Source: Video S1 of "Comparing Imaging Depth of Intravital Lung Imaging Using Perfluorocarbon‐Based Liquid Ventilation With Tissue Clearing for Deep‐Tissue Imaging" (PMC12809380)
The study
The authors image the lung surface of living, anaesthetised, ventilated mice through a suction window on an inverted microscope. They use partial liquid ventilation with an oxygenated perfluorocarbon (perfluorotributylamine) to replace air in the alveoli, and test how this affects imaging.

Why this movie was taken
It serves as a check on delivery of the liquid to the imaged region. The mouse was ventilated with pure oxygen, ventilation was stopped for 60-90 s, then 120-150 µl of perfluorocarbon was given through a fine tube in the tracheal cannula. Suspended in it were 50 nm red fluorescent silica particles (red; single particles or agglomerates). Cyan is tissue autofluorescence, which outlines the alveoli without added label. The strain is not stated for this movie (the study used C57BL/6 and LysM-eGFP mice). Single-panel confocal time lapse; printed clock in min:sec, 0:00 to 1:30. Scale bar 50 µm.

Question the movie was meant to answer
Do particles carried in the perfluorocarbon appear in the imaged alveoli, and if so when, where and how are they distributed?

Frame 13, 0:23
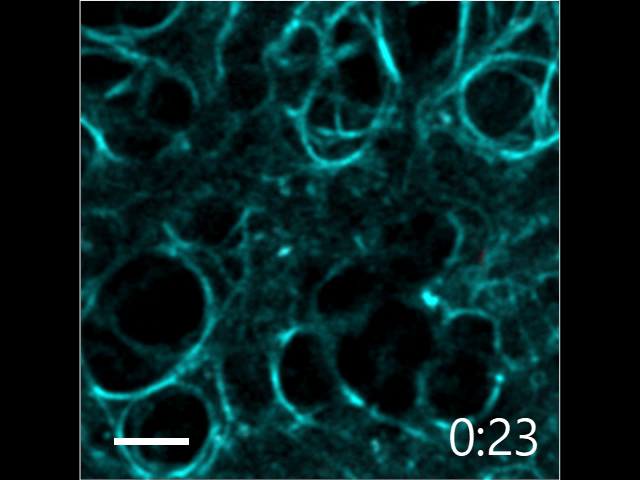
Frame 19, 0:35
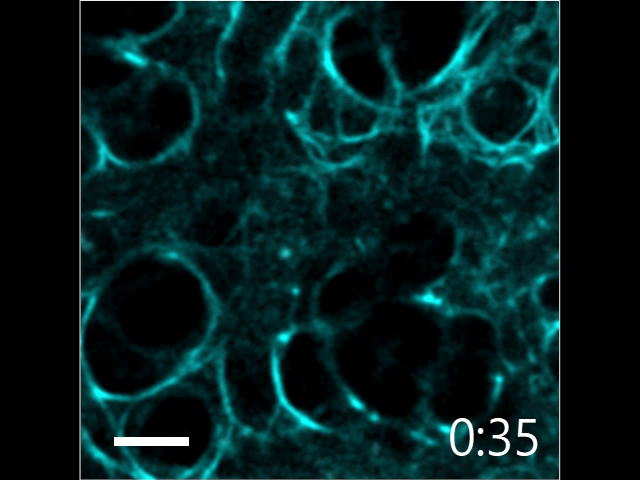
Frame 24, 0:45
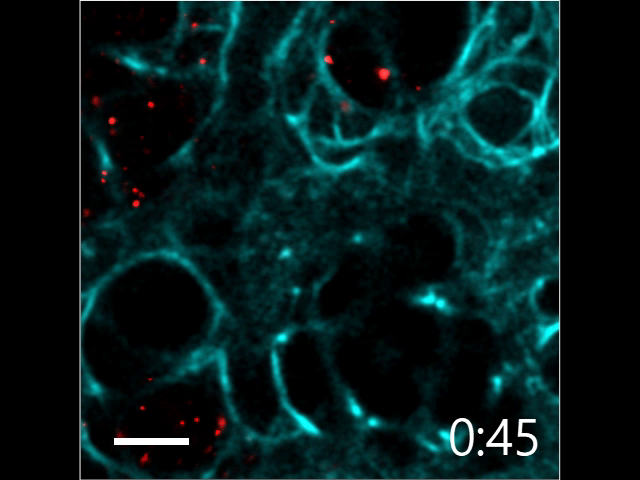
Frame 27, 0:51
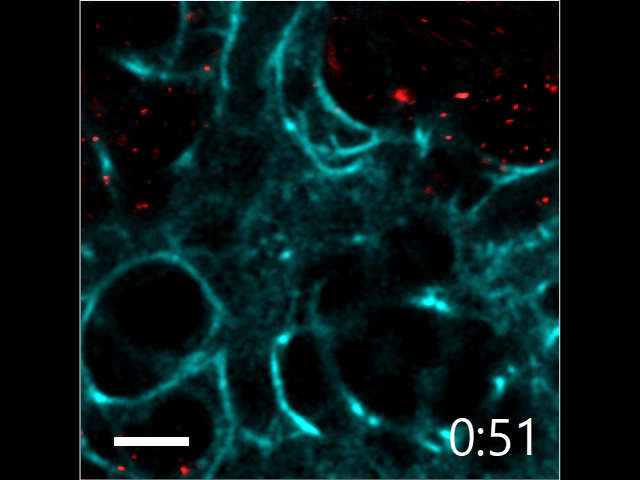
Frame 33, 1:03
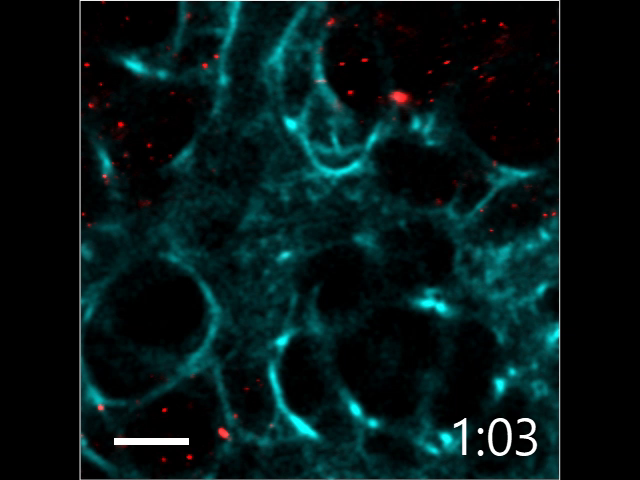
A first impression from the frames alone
The lung opens across the field in one frame step, before particles arrive. Seen: between 0:33 and 0:35 new or wider lumens appear in several regions, with no particles. The first faint particles enter the upper-left sac at 0:37, and the paired lumens that opened at the top get none until 0:45. The small upper-right sac shortens instead of widening, and the central autofluorescent speck stays in view, so a simple focus jump fits poorly. Inference: a pressure front, with gas or particle-poor liquid pushed ahead of the bolus, reopens the region before labelled liquid reaches it. A sideways or depth shift caused by the instillation could contribute.

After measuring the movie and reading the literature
Lung sacs widen before labelled liquid arrives
In one mouse lung that had been slowly losing air space, 8 of 9 measured sac areas in the imaged slice widened within a single 2-second frame step, with no labelled liquid visible yet; gas driven in ahead of the liquid is the likeliest cause, but pressure and depth were not measured.

No pressure, injection or depth record exists for this movie, so the cause of what follows is inferred.

Between 0:33 and 0:35 the picture changes in one step. Frame-to-frame correlation drops from 0.94-0.97 to 0.78 and recovers at once; all rows change, without a tear. Dark lumen area jumps more than in any earlier step in 8 of 9 sac boxes, at each of three fixed thresholds; the lower left is marginal and the upper right sac fails, having shortened. No red rises above noise at that frame, while the same measure finds the first faint particles one frame later. Seven of the 8 widened boxes gain particles later, after 2 to 49 s; one has none by the end.

Two facts narrow the first reader's account. The lumens had been shrinking since the start, as expected when oxygen is absorbed with ventilation stopped; the authors say this collapses alveoli. And the lower field mostly returns to its frame-1 shape: the heart-shaped sac scores 0.951 against frame 1 and 0.869 against frame 18. Only the upper field looks new. Still, 7 of 9 boxes end more open than in frames 2-7.

I favour reinflation by gas. The liquid given is 50-60% of functional residual capacity and must displace gas. A second change falls within two frames of first red in 6 of the 8 boxes that receive particles, but is gradual or off-time in two, and one box also changes before its red. One round dark disc, surrounded by particles and then lost, looks like a gas pocket.

A depth or tilt change is the main rival: the central speck dims and haze falls. A ventilator restart is another; a two-frame alternation appears in the quiet lower field near 0:43, after the step, but two-second sampling cannot exclude one breath. If the clock starts at instillation, as the 60-sec panel suggests, the step is 35 s late for a simple push. Particle-poor liquid also remains possible.

The source reports collapse and particle influx but not this step; Figure S2 could not be displayed. Pressure-driven opening of subpleural alveoli is well known. This is one event in one mouse, an expected mechanical effect: in these boxes, particle arrival does not date widening.

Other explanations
1) Depth or tilt change of the section without real opening, about 0.3. For: lower field returns near its frame-1 appearance; speck and haze dim; upper right shortens. Against: best affine map lifts 18-to-19 correlation only from 0.804 to 0.832; 7 of 9 boxes overshoot frames 2-7; top pair matches no earlier view. Not excluded: needs a z-stack.
2) Ventilator restart or a single breath, about 0.2 (inside the 0.6). For: inflation without particles; a two-frame alternation, absent in frames 1-18, appears later. Against: in the quiet lower field it starts near frame 23 (0:43), and crescent and heart are baseline-steady over 19-22 (0.96-0.98). Sampling about every 1.96 s cannot exclude a breath.
3) Particle-poor liquid at the front, about 0.1. For: particles are sparse, so their absence does not prove absence of liquid. Against: a second change near particle entry in 6 of 8 boxes.
4) Splice, display or dropped frames, under 0.03.

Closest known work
Nearest: PMC12809380 (source; opened), same experiment; states collapse in the oxygen apnoea and later PFC filling. Left as new: only the one-step, particle-free widening and the sac-by-sac delay to red.
PMC6768543 (same group; opened at passages): same protocol, z-stacks before and directly after instillation, filling not resolved.
PMC7145899 (review; opened at passages): alveolar recruitment and distension by intravital microscopy well known; ventilator-driven, no liquid front.
PMC4069582 (opened): pressure- and time-dependent recruitment of subpleural alveoli in rats; gas only.
PMC6283896 (opened at passages): rapid PFC entry into air-filled lamb lung may trap air and overdistend; whole-lung scale.
PMC6818804 (opened at passages): liquid plugs driven by air in rat airways; no alveolar imaging.
Eight searches gave no title or opening on alveoli opening ahead of a labelled liquid front; PMC only.

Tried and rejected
Tests the claim needs but that cannot be run: airway pressure, injection trigger, z-stack, liquid dye, gas-puff or sham control, second animal. Run: fixed-threshold dark area in 9 boxes (8 of 9 for, upper right against, lower left marginal); ray-cast area (noisy for crescent, big left and upper left, failed for lower left); affine motion (poor fit); return to earlier view (lower field yes, which counts against fresh opening); hidden red at frame 19 (none above noise in the displayed channel); tear or splice (rejected); breathing alternation (begins later in the lower field, not decisive); second change at particle entry (6 of 8).

